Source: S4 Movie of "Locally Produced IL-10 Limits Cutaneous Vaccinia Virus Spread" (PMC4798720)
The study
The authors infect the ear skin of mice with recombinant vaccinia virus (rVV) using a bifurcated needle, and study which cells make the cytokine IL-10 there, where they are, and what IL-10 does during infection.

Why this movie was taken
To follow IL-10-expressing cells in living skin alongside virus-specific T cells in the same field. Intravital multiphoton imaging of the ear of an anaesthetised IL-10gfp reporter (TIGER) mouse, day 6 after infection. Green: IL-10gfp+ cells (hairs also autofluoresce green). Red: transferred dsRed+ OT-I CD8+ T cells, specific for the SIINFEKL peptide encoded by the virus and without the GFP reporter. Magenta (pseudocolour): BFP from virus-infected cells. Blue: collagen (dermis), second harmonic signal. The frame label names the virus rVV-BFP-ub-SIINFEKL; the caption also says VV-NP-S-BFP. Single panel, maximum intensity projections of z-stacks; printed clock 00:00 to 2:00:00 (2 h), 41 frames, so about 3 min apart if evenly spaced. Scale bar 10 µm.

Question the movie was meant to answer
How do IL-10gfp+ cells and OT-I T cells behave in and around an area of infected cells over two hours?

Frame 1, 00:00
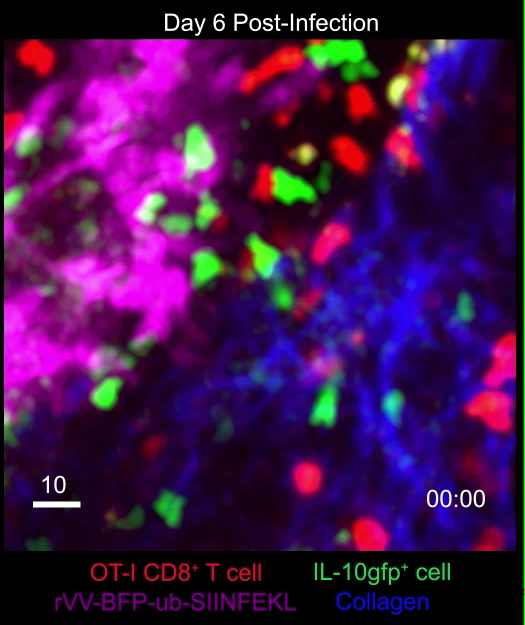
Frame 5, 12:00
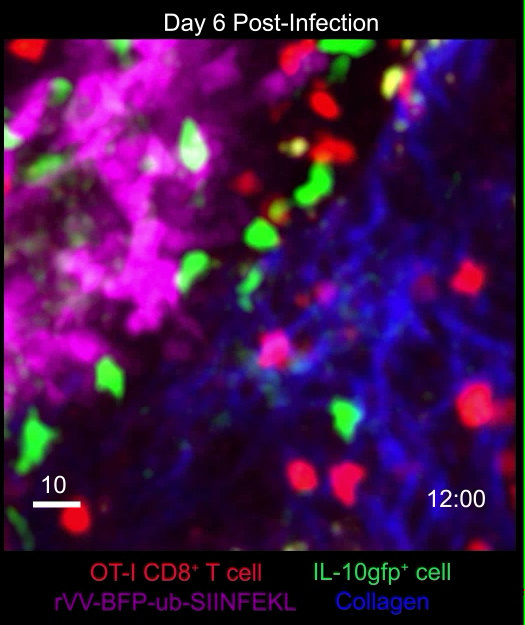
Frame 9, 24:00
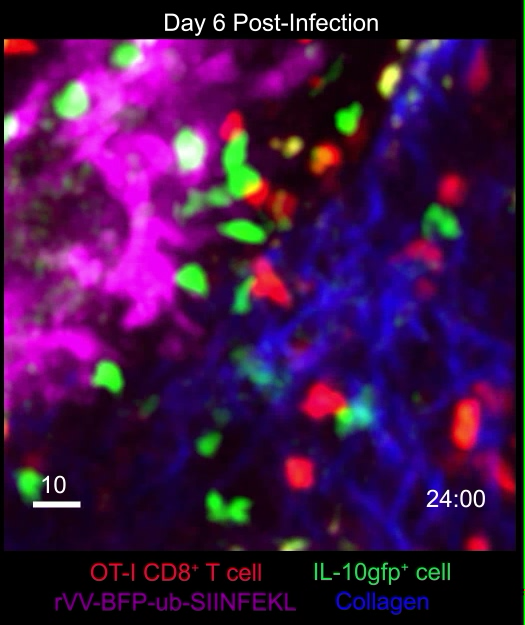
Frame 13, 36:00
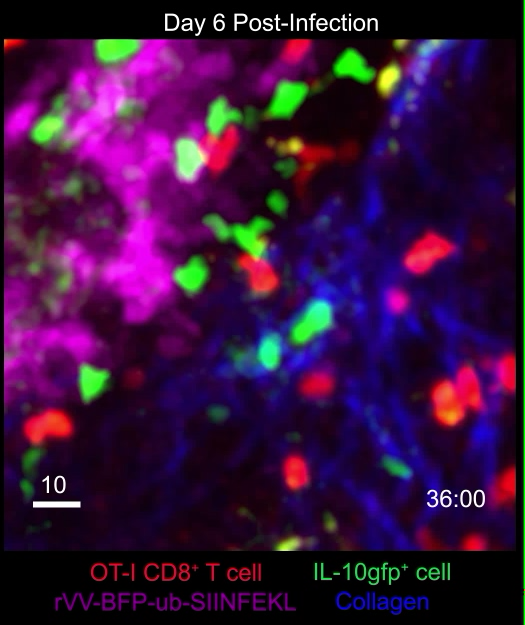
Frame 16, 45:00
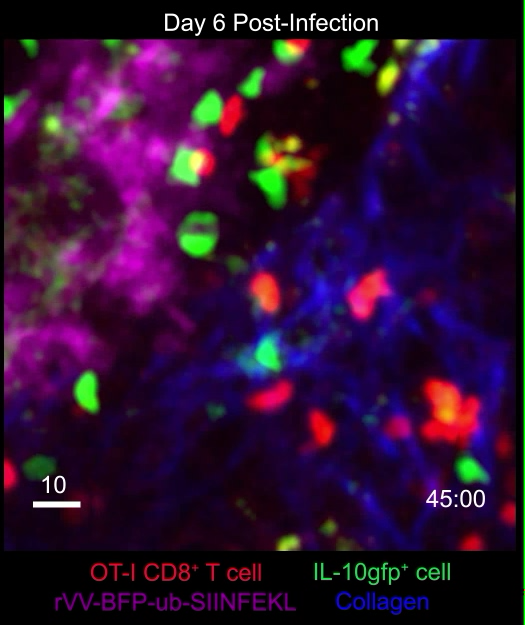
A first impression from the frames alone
A border IL-10gfp+ cell sits still for about an hour, then shrinks, pales and disappears. Frames: this isolated cell keeps its place on the lower patch edge from 00:00, reshaping only slightly apart from slow field drift. From about 54:00 it becomes small and round, looks pale as BFP overlaps it at 57:00-1:03, is faint at 1:06 and is not evident by 1:09. The notes mention retained edge cells but not this one's end. Inference: it could sink into infected tissue, become infected with host shut-off of the reporter, round up and die, or leave the imaged depth. Shrinkage and rounding before loss make death or infection worth testing, but an earlier transient shrinkage at about 27:00 shows that depth or shape changes alone can reduce its profile.

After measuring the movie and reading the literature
Border immune cell fades and drops from view
One IL-10-reporter cell that sat for about an hour at the edge of virus-infected skin flickered and then dropped from view within about ten minutes; it may have slipped under or into the infected patch, but this projected movie cannot show whether it moved in depth or died.

What is untested comes first: the movie is a projection without depth or a viability marker, so the cause of this cell's loss cannot be established. The count is one cell in one movie, and no other movie opened can show a repeat.

At the lower edge of the infected patch, one IL-10gfp+ cell stays beside a ring-shaped infected nest for the first hour. It changes from bean to triangle to crescent and slides several micrometres, averaging about 0.4 µm/min on the movie's own scale. It is lost between 1:03 and 1:12. The core of the observation is right.

Two parts need correcting. First, the decline is not a steady shrinkage. Of six drops of at least 35%, four rebounded in the next frame; at 1:03 the cell regained 89% of its 51:00 signal just before it went. Second, the pallor is mostly not biology. Between 51:00 and 54:00 virus-channel brightness jumps across the whole field (46 to 67) with no matching change in collagen or position. The paper excites BFP with its own laser, and S5 shows similar BFP swings. The field-wide fit predicts most of the extra BFP over the cell. A small later local rise remains, to 117 in the footprint and 137 inside the fading object.

At 1:00 and 1:06 the cell has a dim tail pointing into the nest, and at 1:09-1:15 faint patches lie inside the nest edge. Green cells do lie under the infected dome in the paper's Fig 4D, from another lesion, so a path beneath the nest exists. I favour movement under or into the nest at about 50%.

A check I ran against this reading weakens it. If depth loss were generally reversible here, other bright cells should flicker too; only 2 of 14 large one-step drops rebounded at once, and this cell supplies two such events. Its swings also do not follow the field (r = -0.27). So the flicker is peculiar to this cell or its site, and the final patches could be remnants: death stays at about 25%. Infection with shut-off is unlikely, given the speed of loss and the poor infection of T cells in human blood cultures.

The source paper already reports sessile border cells and plots slow ones. Fig 6A contains this cell, uncircled, present at 1:03 and absent at 1:21. The same bar is labelled 20 there and 10 in the movie, so absolute speeds may be doubled. Arrest of effector T cells at infected foci is known elsewhere. What is left is one cell's undecided exit.

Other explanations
1. Death (about 25%). For: small round profile 54:00-1:03, then dim irregular patches that spread and fade over about 6-9 min, which is what fragments would look like. Against: return to 607 px at 1:03, and the same small profile was reversible at 27:00. Needs a viability dye; cannot be run here.
2. Infection with reporter shut-off (about 4%). For: small local BFP rise (104 to 117; 137 inside the fading object). Against: most pallor is channel-wide; no distinct cell-shaped BFP body; loss within minutes of recovery is too quick for a stable protein if synthesis merely stopped (established knowledge). T cells in human blood were poorly infected in vitro (1.9% versus 19% of non-T lymphocytes; PMC535549), but those were not activated mouse skin T cells.
3. Resumed crawling sideways between frames (about 12%). For: other cells move this far in 3 min. Against: it dims in place; the dim green cell on the right is already beside it at 1:03 and 1:06.
4. Pure imaging loss (about 9%). For: collagen falls threefold from its early peak (27 to 9) and bright green area from 4.2% to 1.6% over the movie, with upper-left green falling too. Against: its swings do not track the field, and BFP is steady after 54:00.

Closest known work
PMC4798720 (source, opened) is nearest: same field, sessile border cells reported and plotted. Left as new: only the uncommented loss of one such cell.
PMC3063765 (opened by passages): effector CD8 T cells slow, arrest and are confined in Listeria foci in spleen; different organ and pathogen; passages read do not describe loss of an arrested cell.
PMC535549 (opened by passages): poor vaccinia infection of human T cells in vitro; bears on the infection rival only.
PMC5028057 (abstract only): CD8 motility and confinement in influenza-infected trachea.
The earlier skin vaccinia imaging paper (ref 26) was not found in search, so it is untested.

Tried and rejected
Refocus or splice at 51:00-54:00: rejected as the main cause of pallor; BFP jumps but collagen and xy position do not; a small focus change is not excluded. Finding this field in S5 for a second view: no trustworthy match (averaged score 0.26, inconsistent positions). Autofluorescent landmarks as focus reference: scattered, script stopped at an edge spot, not used. Flicker as a general feature of the field: not supported (2 of 14 large drops rebound; r = -0.27). Census of other vanishing cells: the link limit cannot separate loss from fast movement, so not used as proof. Of 11 slow tracks of at least 10 frames, a second patch-edge cell (195,258; frames 1-14) showed no dip before its track ended.

